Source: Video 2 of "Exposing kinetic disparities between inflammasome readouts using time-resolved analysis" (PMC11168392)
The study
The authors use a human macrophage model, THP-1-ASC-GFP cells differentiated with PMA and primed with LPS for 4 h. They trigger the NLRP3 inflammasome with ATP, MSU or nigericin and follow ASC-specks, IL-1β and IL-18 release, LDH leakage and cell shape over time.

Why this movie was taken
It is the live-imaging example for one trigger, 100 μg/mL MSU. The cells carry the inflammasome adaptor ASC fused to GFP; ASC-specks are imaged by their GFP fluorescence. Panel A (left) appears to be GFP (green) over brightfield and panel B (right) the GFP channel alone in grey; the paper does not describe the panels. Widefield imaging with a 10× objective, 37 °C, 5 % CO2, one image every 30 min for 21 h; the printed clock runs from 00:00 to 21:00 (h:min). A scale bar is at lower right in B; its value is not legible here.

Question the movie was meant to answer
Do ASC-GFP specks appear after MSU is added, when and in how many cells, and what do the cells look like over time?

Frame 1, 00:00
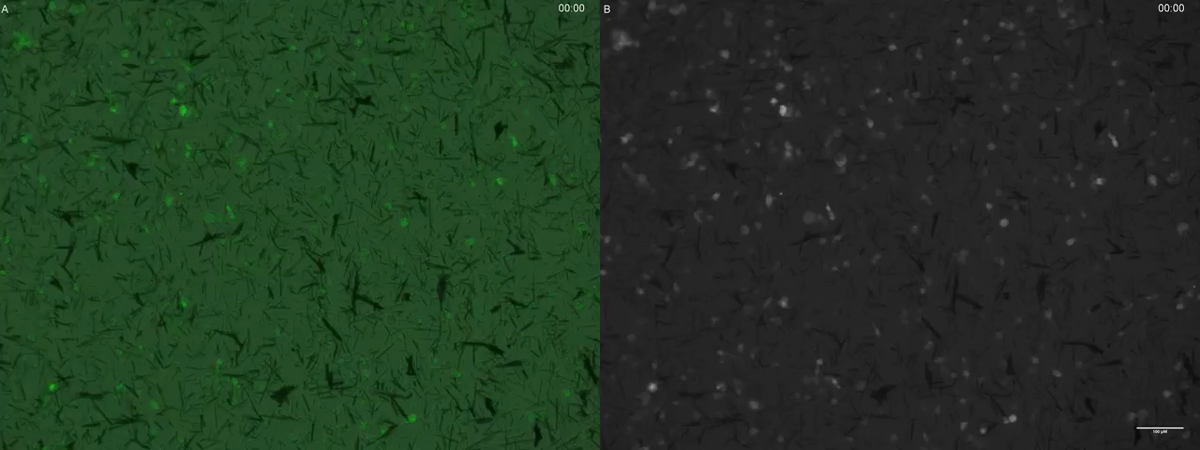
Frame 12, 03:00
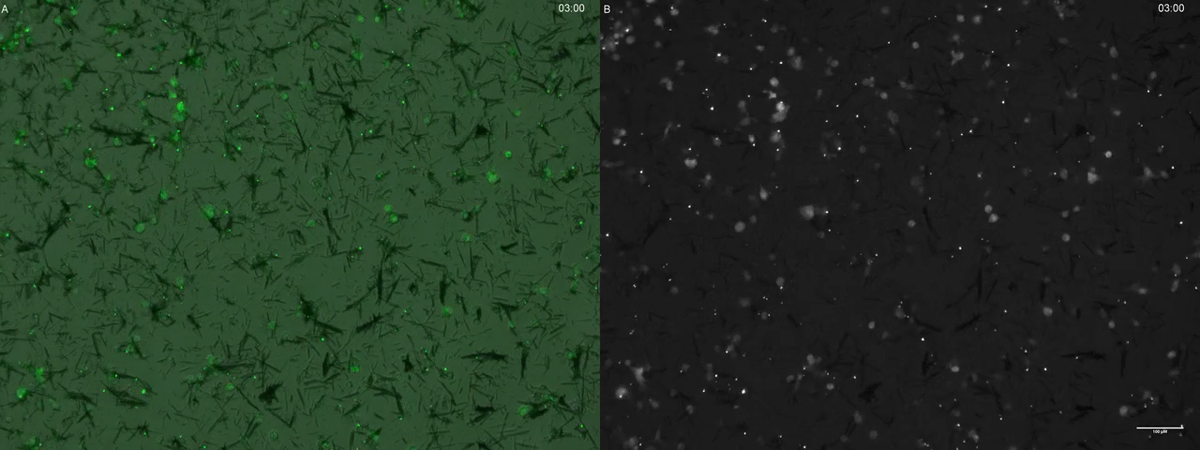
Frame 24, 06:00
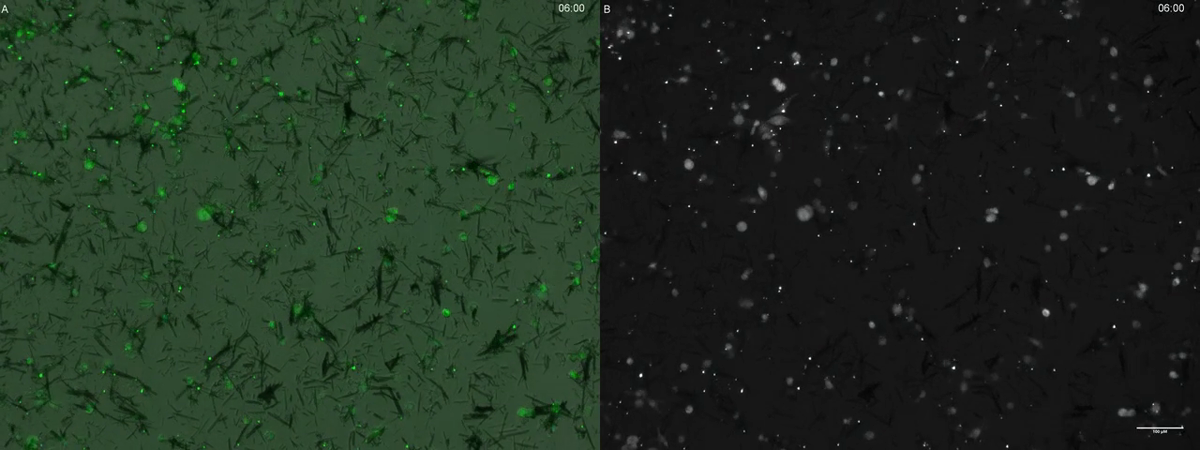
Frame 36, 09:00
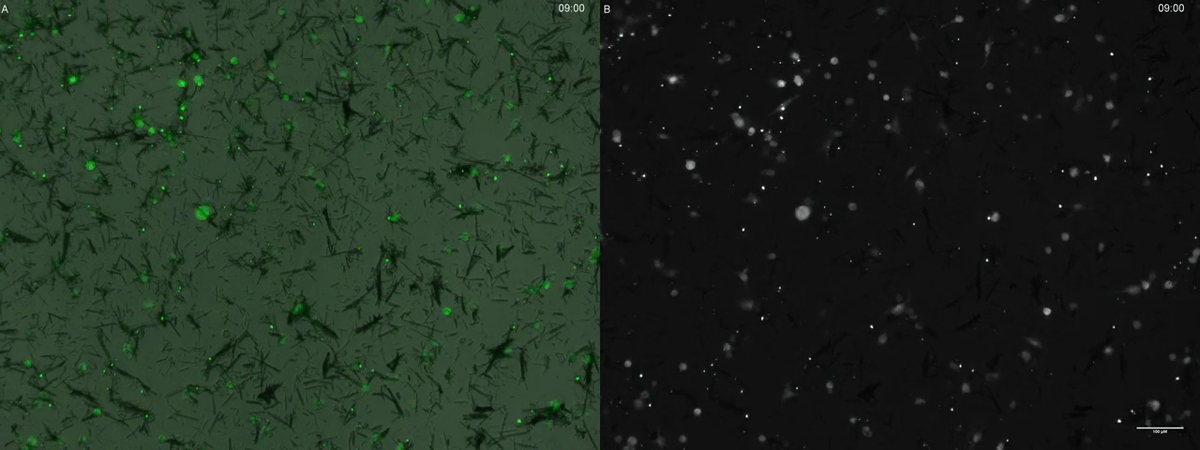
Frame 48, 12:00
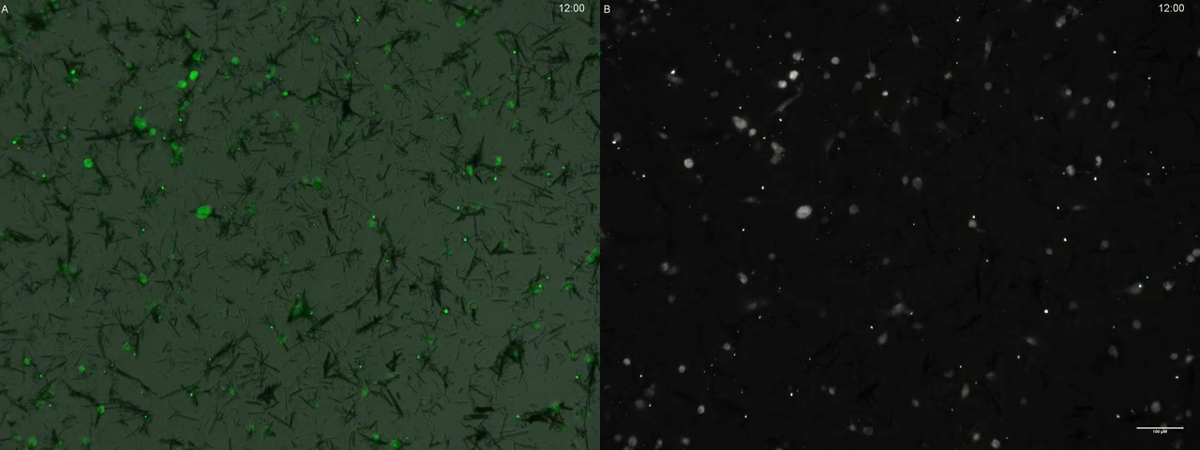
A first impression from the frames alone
Early specks often arise where no bright diffuse cell was seen, while the brightest ASC-GFP cells wait for hours. Seen: many points of the first 3 h wave appear where only faint or no diffuse GFP was visible. Several of the brightest diffuse cells stay unassembled much longer: the large cell and the touching pairs until about 06:30–08:30, the rounded cell until 10:30–11:00, and the very large cell throughout. Established: a higher ASC concentration should, if anything, favour nucleation. Inference: latency is set upstream of ASC, or reporter brightness marks a cell state, such as stronger NF-κB signalling, that is more resistant. Survivorship also contributes, because cells that stay alive keep making reporter and brighten, and condensation makes dim cells newly detectable.

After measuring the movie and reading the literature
Bright reporter cells do not generally wait longer
In one movie of urate-treated macrophages, initially bright cells did not form inflammasome specks later than the rest (13 of 40 tracked bright cells converted by 3 h, against 13 of 123 others), although most tracks were lost and a lag of the very brightest behind middling cells cannot be ruled out.

What could not be tested comes first. The reader's decisive test needs a separate cell label; there is none, needles hide outlines, and 131 of 163 of my MSU tracks are lost. The result below covers one field.

When a macrophage fires its inflammasome, diffuse ASC collapses into one speck. The reader saw specks where no bright cell had been, while the brightest cells seemed to wait, and suggested bright reporter marks resistance or that latency is set upstream.

Specks do arise from dim cells, but without preference. Of 199 new specks in 0.5-3 h, 17-20% had no detectable GFP beneath them half an hour earlier, against 56-64% of random positions; mean brightness percentile was 0.47-0.49. Of 35 such specks, 26 had a cell within 12 pixels, and their flux matched dim-cell specks.

Bright cells as a class do not wait. Ranked by frame-1 brightness, 13 of 40 in the top quarter convert by 3 h against 13 of 123 others; loss of dim tracks inflates that gap. Hazard ratio per doubling is 1.17 (0.90-1.53) and 0.99 (0.67-1.69) in the brighter half. Brightest fifth against all others is 0.95-1.52, every interval including 1.

Some measurements go the other way. Against the middle fifths alone, the brightest fifth converts at 0.73-0.85 of the rate, one of three intervals just reaching 1.00. It lies below the fourth fifth in six of seven detector settings, significantly in two. Inserted test specks show this is not missed detection (recall 89-98%), and that the default detector misses dim-cell specks (recall 0.11), so I do not claim a positive relation in MSU. Late MSU and ATP specks also favour below-average positions (percentiles 0.34-0.45). A lag of the brightest cells therefore remains possible, about 20%.

The named slow cells are real. Two rose from 21 to 87 and 30 to 97 in six hours, but all six cells tracked that long were already at rank 0.83 or higher (crops). Survivorship helps explain how they stand out, not all of their brightness. Continued NF-kB-driven synthesis (reporter: PMC13139490) is inference.

With nigericin, 113 of 145 tracked cells convert and brighter is sooner, 1.26 (1.13-1.42). ATP has five tracked events.

The source paper, text and every figure, never relates brightness to latency. Nearest are the group's later speck tracking (PMC13139490) and ASC supersaturation in THP-1 cells (PMC13012725); the latter fits a weak dependence on ASC level.

Verdict: true anecdotes, no overall delay of bright cells; upstream latency and resistance are untested.

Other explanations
1) The very brightest cells resist or lag in MSU. FOR: 0.73-0.85 of the middle fifths, 6 of 7 settings in the same direction, recall 89-98%, not seen in nigericin (1.16-1.39). AGAINST: only one of three tile intervals reaches 1.00; by frame-1 brightness the top tenth (5/16) matches the next group (8/24); matching of specks to large or clustered bright cells is less certain. Cause (NF-kB state, crystal uptake) untested. Likelihood 20%.
2) Latency is set upstream of ASC. FOR: flat hazard in the brighter half; ASC at about 20% of normal still clusters fast after AIM2 triggering. AGAINST: reporter is not total ASC, and nothing upstream was measured. Compatible with the best explanation; the movie cannot test it.
3) More ASC speeds nucleation. FOR: nigericin 1.26 (1.13-1.42), where 113/145 convert. AGAINST: brighter half alone 1.17 (0.90-1.48); in MSU the rise is partly detection. Likelihood 25% for MSU.
4) Specks drifting in from elsewhere. FOR: 9 of 35 'no-cell' specks have no cell within 12 px. AGAINST: that is 9 of 195. Likelihood 10% for more than a minority.

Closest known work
PMC13139490 (opened in passages): nearest. Same group and images; tracks ASC-GFP specks, reporting formation time and lifetime by trigger; states the reporter is NF-kB-driven. Differs: no pre-speck diffuse brightness against latency in the passages read.
PMC13012725 (opened in passages): ASC is supersaturated in THP-1 cells; it clusters quickly after AIM2 triggering even at about 20% of normal level, and permeabilisation rises with ASC level. Same: ASC level against outcome. Differs: AIM2, optogenetic, inducible ASC, no MSU.
PMC10055258 (not opened): its preprint. PMC4917984 (abstract only): ASC filaments as amplifier.
Left as new: only an unproven lag of the brightest cells in one MSU field.

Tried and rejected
- First speck finder: wide exclusion lost new specks near bright cells and its contrast rule took cell texture for specks. Replaced by a sharpness ratio.
- Dip in the brightest fifth as a detector fault: rejected; inserted specks are recovered at 89-98% there and in the middle at the settings that show it.
- The dip as an established effect: not accepted; tile intervals reach 1 and one setting reverses it.
- A simple rise with brightness in MSU: not accepted, because default recall is 0.11 in the dimmest fifth.
- Chance matching: displaced specks give 1-3% per interval.
- Positive control: same tracker finds 113 conversions of 145 in nigericin.
- Remaining weakness: 42-74% of cells in the upper three fifths are excluded at 0 h for lying near weak point detections.

